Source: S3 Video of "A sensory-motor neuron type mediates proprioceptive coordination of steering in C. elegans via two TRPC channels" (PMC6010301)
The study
The authors study how C. elegans steers its head during forward crawling, and test what two TRPC channel genes, trp-1 and trp-2, and the SMD head neurons (dorsal pair SMDD, ventral pair SMDV) do in it.

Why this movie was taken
It is the wild-type recording of SMD activity, to be compared with a trp-1 trp-2 double mutant in another movie. A young adult moves freely on a 2% agarose pad under a coverslip (20x objective, widefield fluorescence). The calcium sensor GCaMP3 (grey, brighter when calcium rises) is expressed from the flp-22p-Δ4 promoter, which labels SMD and also some other head neurons (ASG, and CEP or URX). Dorsal is up, ventral is down. SMDV cell bodies lie on the dorsal side and SMDD cell bodies on the ventral side; white arrowheads mark them at the beginning. One panel, with a "Wild-type" label in some frames. Recordings were made over 80 s; the length of this clip in real time, frame interval and scale are not stated.

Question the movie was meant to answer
Does calcium in the SMDD and SMDV cell bodies change as the head bends dorsally and ventrally, and if so, how does each relate to the bending direction?

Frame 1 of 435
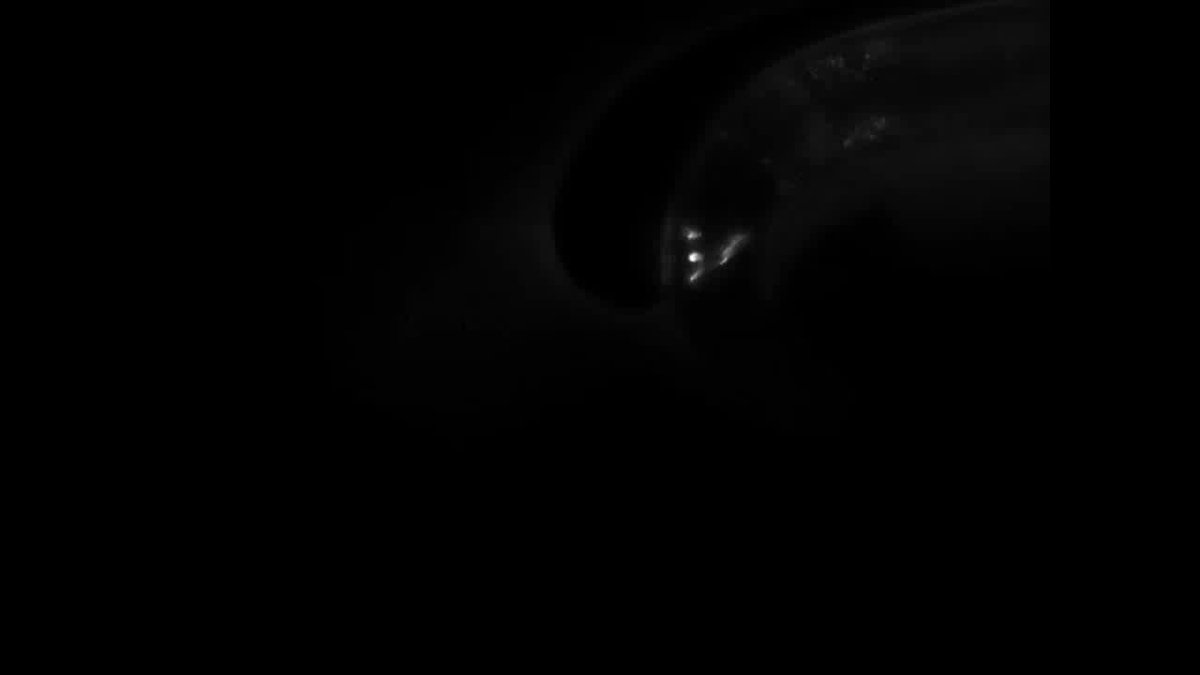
The worm steers by swinging its head dorsally and ventrally as it crawls, and the SMD neurons are part of the circuit that sets those bends. From other work, SMDs are cholinergic motor neurons with axons in the nerve ring, where they contact head muscle: SMDD targets dorsal muscle and SMDV ventral muscle, each from a cell body on the opposite side. Their long posterior processes, largely without synapses, have been proposed to sense stretch. An SMD could therefore drive bending, report it, or both, and TRP-1 and TRP-2 are candidate channels for the calcium entry. This wild-type recording tests whether GCaMP3 in each soma follows bend direction.

The head is now bent ventrally: the body, marked by gut granules probably glowing by autofluorescence, arches over so that its dorsal surface forms the outside of the curve. Compact GCaMP3-positive structures lie toward that convex dorsal side, where SMDV somata belong, with an elongated group toward the concave ventral side, where SMDD somata belong. A faint strand between them is probably a nerve-ring process. No arrowheads are visible here, and other head neurons are labelled, so cell identities remain tentative. One frame cannot show whether calcium is high or low, since expression and focus also set brightness.

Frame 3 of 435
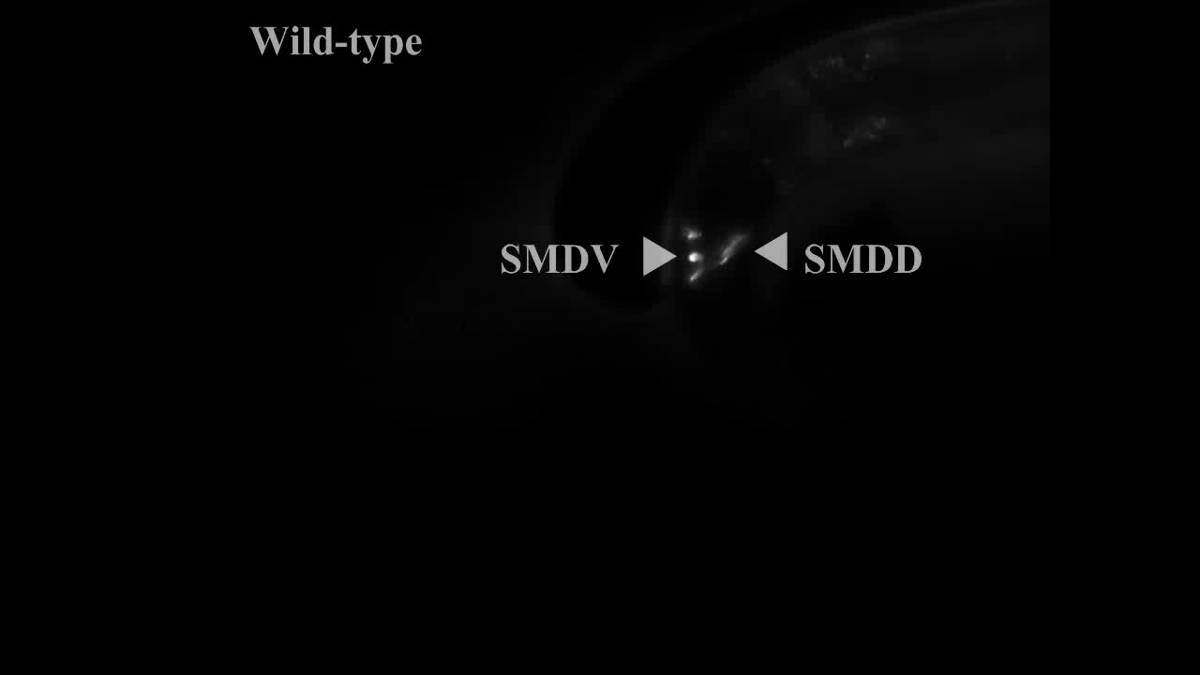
The worm holds the same ventral bend, and neither the posture nor GCaMP3 brightness in any neuron visibly changes. The image may simply be held while the labels appear, so this stillness says nothing about how steady SMD calcium is.

The arrowheads now settle the identities left tentative earlier. SMDV is the compact, round soma in the middle of the dorsal row, on the outside of the bend, and SMDD lies within the elongated group on the inside. The unmarked structures just anterior and posterior to SMDV could be other flp-22p-labelled neurons or processes, so they should not be read as SMDV activity.

SMDV is the brighter of the two during this ventral bend. That would fit a neuron active when the ventral muscle it targets shortens, but unequal expression or focus could give the same picture. The test is whether the balance reverses when the head swings dorsally.

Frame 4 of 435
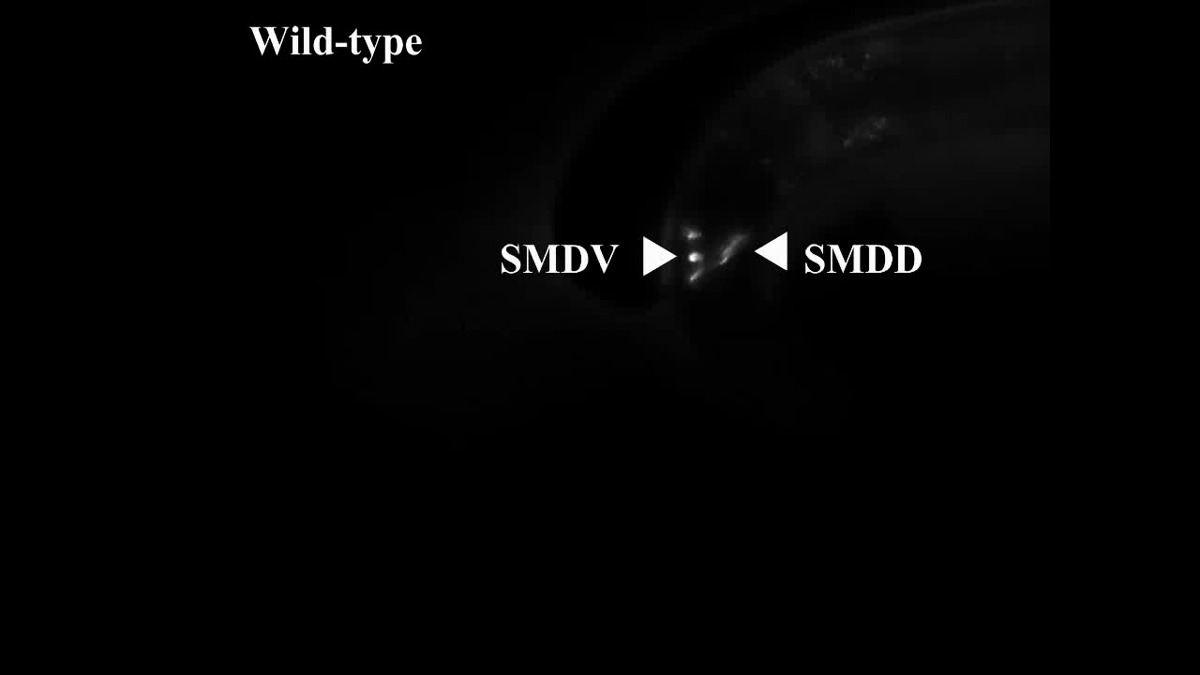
The worm and its SMD neurons have not visibly changed: the head keeps the same ventral bend, and GCaMP3 in SMDV, SMDD and their unmarked neighbours has the same brightness and shape as before. Only the labels have grown brighter. The even gut granules and unmoved body outline support the earlier suspicion that one image is being held while the annotation fades in, so the interval carries no information about how long SMD calcium persists.

What it does provide is a reference posture, with SMDV brighter than SMDD while the head is bent ventrally. Whether that difference reflects calcium can only be judged once the worm moves. If activity follows bending, each soma should change relative to its own level here as the head swings, whereas a fixed difference in expression would leave SMDV brighter in both directions.

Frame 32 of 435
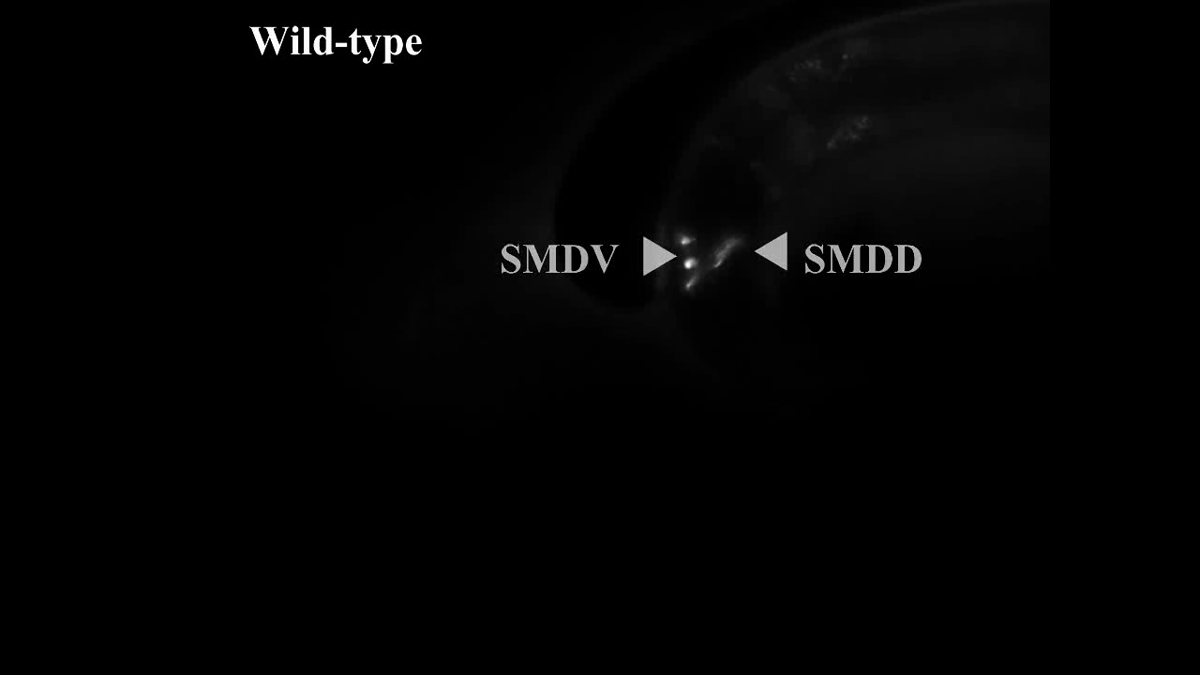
The worm is now creeping slowly forward while its head stays bent ventrally. The gut granules advance toward the head, and the neurons shift less and in a more ventral direction, roughly following the curve of the body. This unequal movement argues against simple stage drift, so any held image was limited to the opening frames.

SMDV remains the brighter soma, and neither its GCaMP3 signal nor that of SMDD changes beyond small fluctuations. Steady signal in an unchanged posture is compatible with SMDV calcium staying raised for as long as ventral bending lasts, either because the neuron is driving ventral muscle or because it is receiving feedback about the bend. It is equally compatible with fixed differences in expression or focus. Forward progress alone, without a change in bend direction, therefore does not visibly alter the balance between the two neurons, and the informative event is still a dorsal swing.

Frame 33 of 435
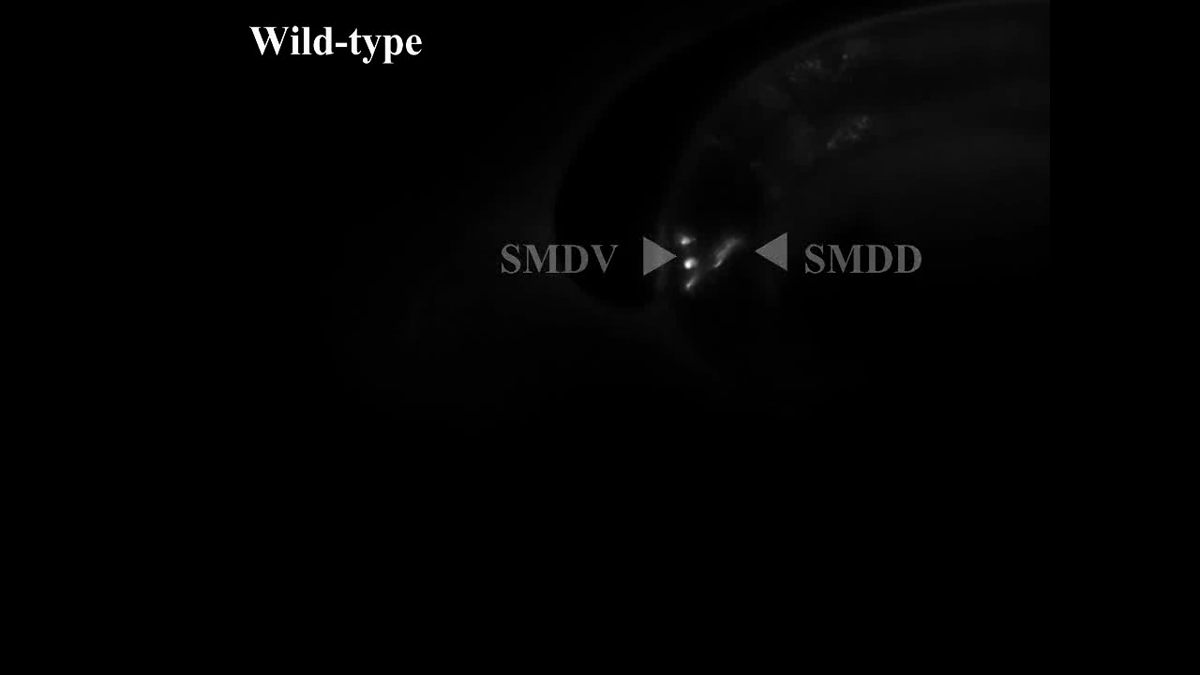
The worm and its SMD neurons do not visibly change: the head keeps its ventral bend, SMDV remains the brighter soma on the outside of the curve, and SMDD and the unmarked flp-22p-labelled neighbours keep their GCaMP3 signal. Only the annotation is fading. One frame is too short to tell steady calcium from slow change, particularly as calcium signals in a soma, read through GCaMP3, generally rise and fall more slowly than that.

Once the arrowheads go, the somata have to be followed by their arrangement: SMDV as the compact middle member of the dorsal row, and SMDD within the elongated ventral group. SMDD will be the harder one to read, because its soma is not clearly separated from the rest of that group, so a brightening there could come from a neighbouring cell or process.

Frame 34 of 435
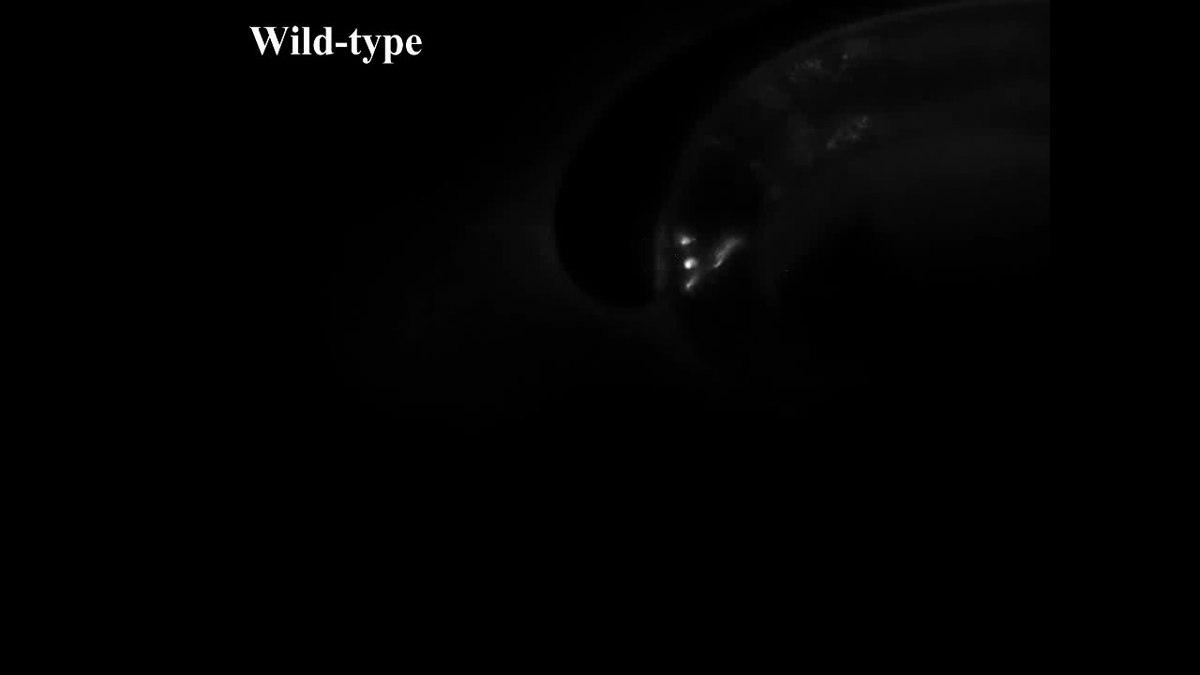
The worm and its SMD neurons show no visible change: the head stays bent ventrally, SMDV is still the brighter compact soma on the outside of the curve, and GCaMP3 in the elongated group containing SMDD holds its level and shape. The arrowheads and neuron names have disappeared, and the gut granules and body outline have not moved appreciably, so nothing here suggests that either neuron has gained or lost calcium.

This is the last labelled posture, and it leaves the starting condition as it was: SMDV brighter than SMDD during a ventral bend, with calcium and unequal expression or focus still not separable. From here, each soma is best compared with its own level in this posture, and the unmarked neighbours in the dorsal row offer a rough check, since a focus shift would probably alter them along with SMDV.

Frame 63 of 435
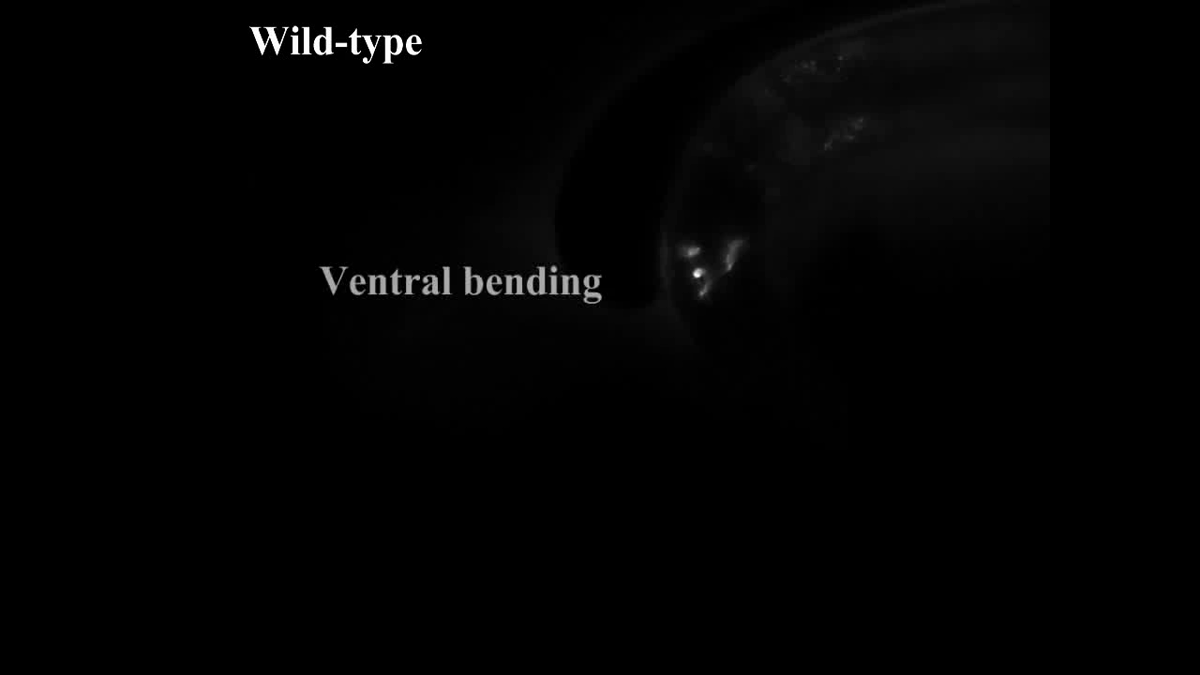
The worm deepens its ventral head bend while creeping forward, and the authors' caption now names this phase. The dorsal row and the elongated ventral group both rotate so that their anterior ends swing toward the ventral side, as expected if ventral head muscle is shortening more than dorsal muscle. The neurons drift only slightly at first, and most of the inward swing comes in the last few frames.

SMDV stays the brightest compact soma throughout, without a clear further rise. The group containing SMDD looks slightly dimmer and patchier at the end, but the dorsal neighbour posterior to SMDV also changes shape, so tilt or focus could explain this as readily as falling calcium.

SMDV is therefore bright while its target muscle is probably contracting. That still fits either motor drive or feedback about the bend, and without a dorsal bend for comparison, a fixed expression difference is not excluded.

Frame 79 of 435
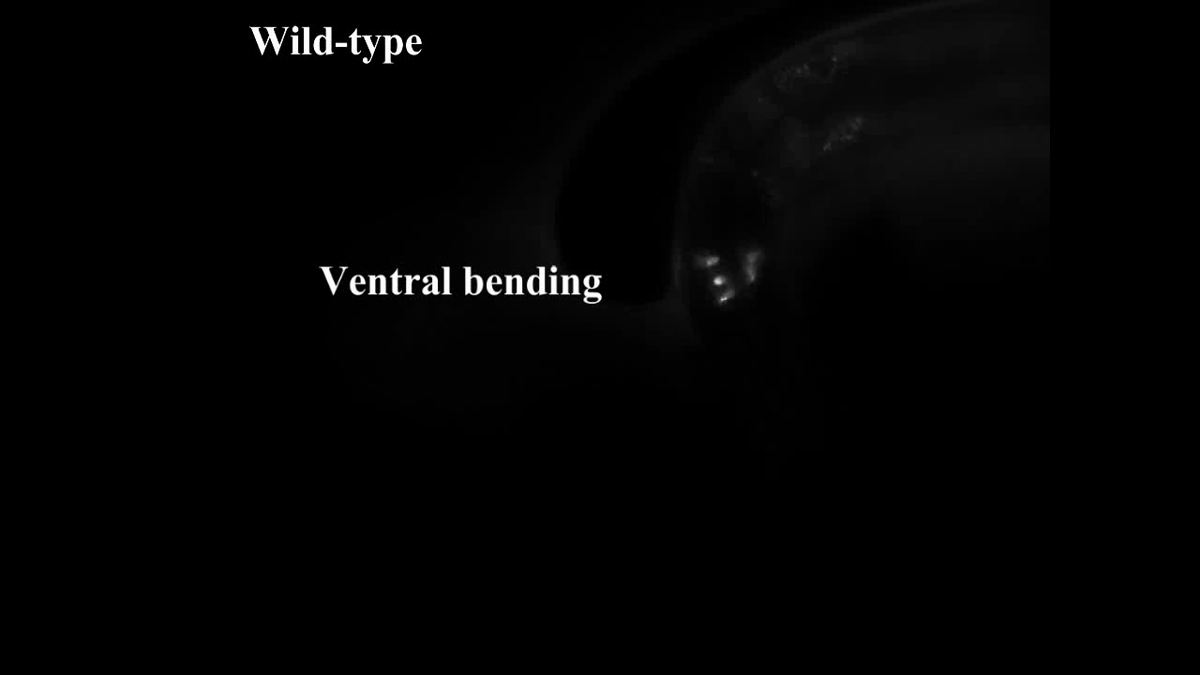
The worm curls its head further ventrally. The dorsal row and the ventral group move inward together and the row tilts a little more, while the gut granules stay nearly in place, so this is mainly bending of the head with little forward travel. Ventral head muscle is probably still shortening. The swing is uneven: slow at first, with the largest shift in the last few frames.

SMDV stays bright but loses roughly a sixth of its GCaMP3 signal while the bend deepens. Its posterior neighbour loses about a tenth over the same frames, its anterior neighbour brightens into a compact spot, and the ventral group blurs, so tilt or focus probably accounts for much of the SMDV loss. The group containing SMDD shows no increase.

SMDV calcium therefore does not grow with bend depth here, and it may already be past its maximum before the head reverses. A fixed expression difference between SMDV and SMDD also remains possible until then.

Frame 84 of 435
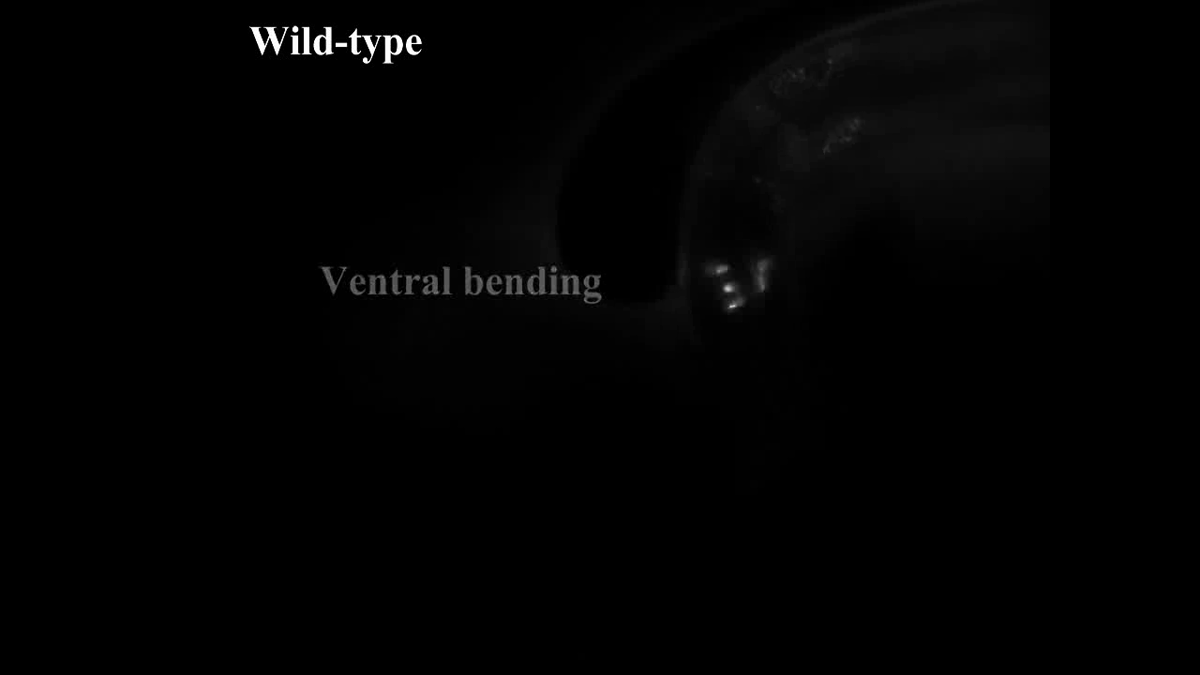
The worm carries its head a little further ventrally and forward around the same bend. The dorsal row and the ventral group move together by roughly a soma's width, while the row keeps nearly the same tilt and the gut granules advance only slightly. The neurons are therefore mainly being displaced along and into the curve, with little added local rotation, and almost all of this shift is complete before the last frame. The caption is fading, but the head has not begun to swing back.

SMDV is still a bright soma but keeps dimming slightly, and its anterior neighbour now looks as bright. Its posterior neighbour dims by a similar fraction, so this step cannot be called an SMDV calcium change. The elongated group containing SMDD looks sharper again without getting brighter overall, which supports the earlier idea that its blurring came from tilt or focus. Sustained ventral bending is thus not holding SMDV signal at its earlier level, but focus, bleaching and falling calcium remain possible causes.

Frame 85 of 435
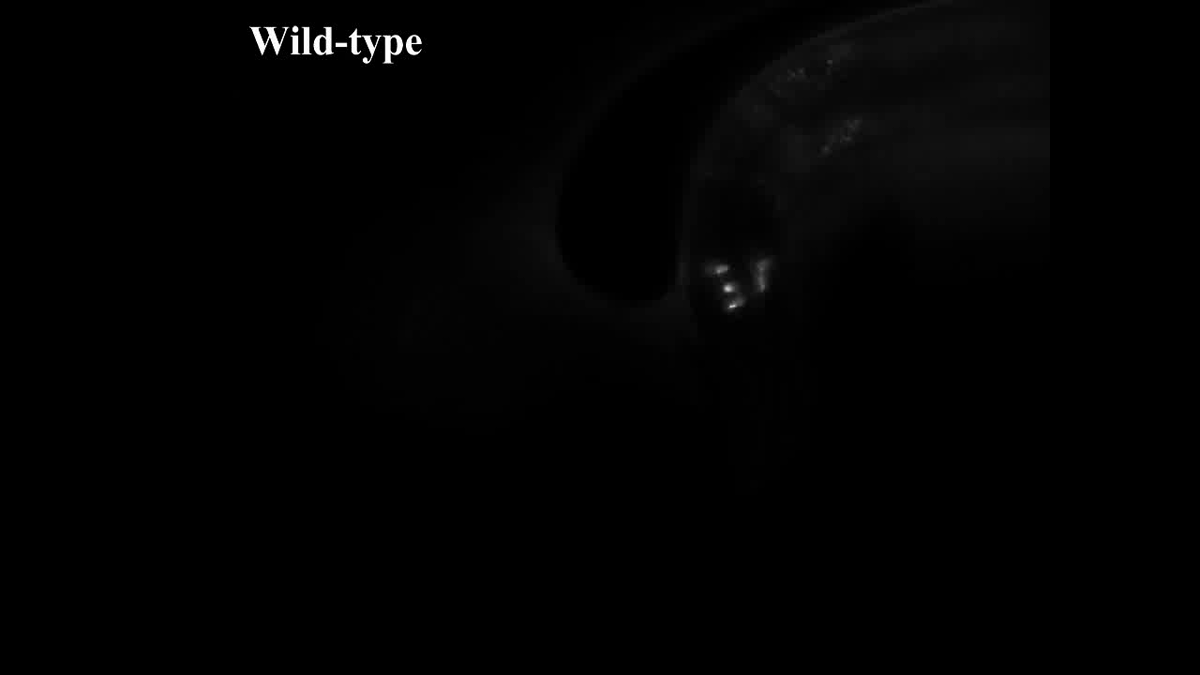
The worm and its SMD neurons do not visibly change: the head holds its deep ventral bend, SMDV stays bright within the dorsal row on the outside of the curve, and GCaMP3 in the ventral group containing SMDD keeps its level and shape apart from slight differences in sharpness. Only the authors' caption has gone, and its disappearance does not coincide with any reversal of the head.

SMDV is nevertheless about a third dimmer here than in the labelled reference posture, although the head is bent more. Its posterior neighbour has lost nearly a quarter, so most of this decline is shared and may be bleaching, focus or tilt. A change specific to SMDV would have to show as a fall relative to that neighbour. Slow decay of somatic calcium and of GCaMP3 can delay such a fall, so its timing alone would not separate motor drive from feedback.

